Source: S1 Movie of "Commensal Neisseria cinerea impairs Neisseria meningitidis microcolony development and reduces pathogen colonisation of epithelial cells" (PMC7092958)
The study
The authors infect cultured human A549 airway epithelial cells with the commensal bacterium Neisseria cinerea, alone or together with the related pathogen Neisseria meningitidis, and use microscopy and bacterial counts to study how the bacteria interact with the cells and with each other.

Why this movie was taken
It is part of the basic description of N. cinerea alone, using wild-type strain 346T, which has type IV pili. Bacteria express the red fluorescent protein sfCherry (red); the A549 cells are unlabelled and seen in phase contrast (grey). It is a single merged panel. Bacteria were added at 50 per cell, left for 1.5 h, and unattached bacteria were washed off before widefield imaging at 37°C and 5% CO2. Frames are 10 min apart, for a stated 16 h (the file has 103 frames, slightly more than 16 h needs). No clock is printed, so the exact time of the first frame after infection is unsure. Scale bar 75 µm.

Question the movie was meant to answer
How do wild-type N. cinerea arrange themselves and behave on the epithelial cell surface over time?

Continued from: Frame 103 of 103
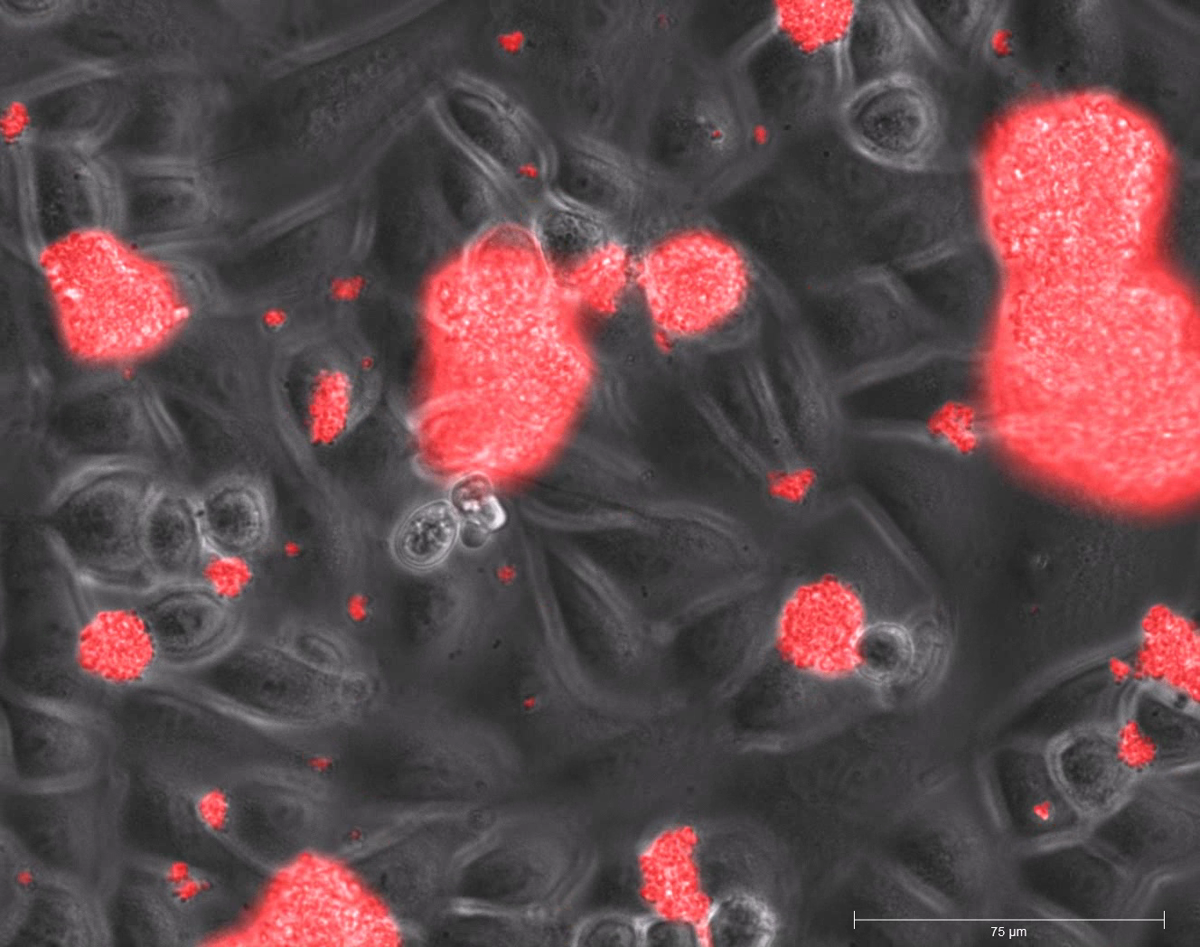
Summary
Wild-type *N. cinerea* builds cohesive microcolonies on a living, still-dividing epithelium, first mainly by growth and later increasingly by fusion. Times count from the first frame. At 0 h, sfCherry marks one 6 µm cluster and one tiny spot. The cluster reaches about 11 µm by 2.2 h, 20 by 17 µm by 4.3 h and 28 by 22 µm by 6.5 h, as expected from division with daughters held together, plus some capture. From about 7.7 h, colonies and small groups converge and merge, sometimes growing faster than division allows. The founder reaches 52 by 41 µm by 11.3 h and about 63 by 42 µm at 17 h. Two large edge colonies join near 12 h but never fully round up. Small groups appear, move and vanish throughout, probably by shedding and recapture, while no large colony visibly disperses. Not every bacterium takes part: the first tiny spot stays the same size for nearly the whole movie, and another for about 11 h. Host cells round, divide and flatten beside bacteria; one cell, round from the first frame, starts blebbing near 13.3 h and is reduced to compact bodies by 16.5 h. Type IV pili probably provide cohesion and traction.

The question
The movie answers this well for arrangement, partly for behaviour. It clearly shows *N. cinerea* arranged as discrete, compact microcolonies, often at host-cell margins, rather than as an even lawn (frames 14 to 40). The colonies are dynamic: they enlarge, move, deform, fuse and sometimes relax (frames 47 to 60, 69 to 78), while some contacts reverse (frames 73 to 78). By frame 103, large aggregates coexist with scattered small groups. The study's companion movies supply the pilus control: bacteria lacking both *pilE* genes spread as flat, widening carpets, even in the same dish as compact wild-type colonies. Compact three-dimensional colonies therefore depend on pilin. These movies do not test whether retraction drives the movements, how the first colonies assembled, or how much growth, recruitment, host movement and flow each contribute. One field, dim bacteria and a focus change limit counting and tracking.

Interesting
Fusion may behave like viscous droplets that relax more slowly when larger. A pair of groups forming an 18 µm strip compacts in about 30 minutes, but the edge pair, each roughly 50 µm across, keeps its waist for five hours. A gonococcal model predicts relaxation time rising with the square of colony radius (PMC8132470), so size alone could explain this without host grip. I am confident of the shapes, not the mechanism. Measure neck width against colony size on host cells and on glass, using strains with graded retraction strength, since gonococci lacking PilT do not form microcolonies at all (PMC5142622).

The cell that blebbed beside the founder was already round at the first frame, about seven hours before the founder touched it, and neighbours divided normally. Another cell also stays round to the end without fragmenting. Failed mitosis or earlier damage is therefore at least as plausible as bacterial injury, and a bacterial cause is a weak guess. Test with chromatin and caspase reporters, scoring death against distance from colonies, with uninfected controls.

The unchanging tiny spots could be dead, dormant or internalised bacteria, or fluorescent debris. Immobile small aggregates that never merge are also known in gonococci and may be dead cells (PMC4565587). I am confident that they do not grow, not of what they are. A viability dye and an antibody reaching only outside bacteria would separate these.

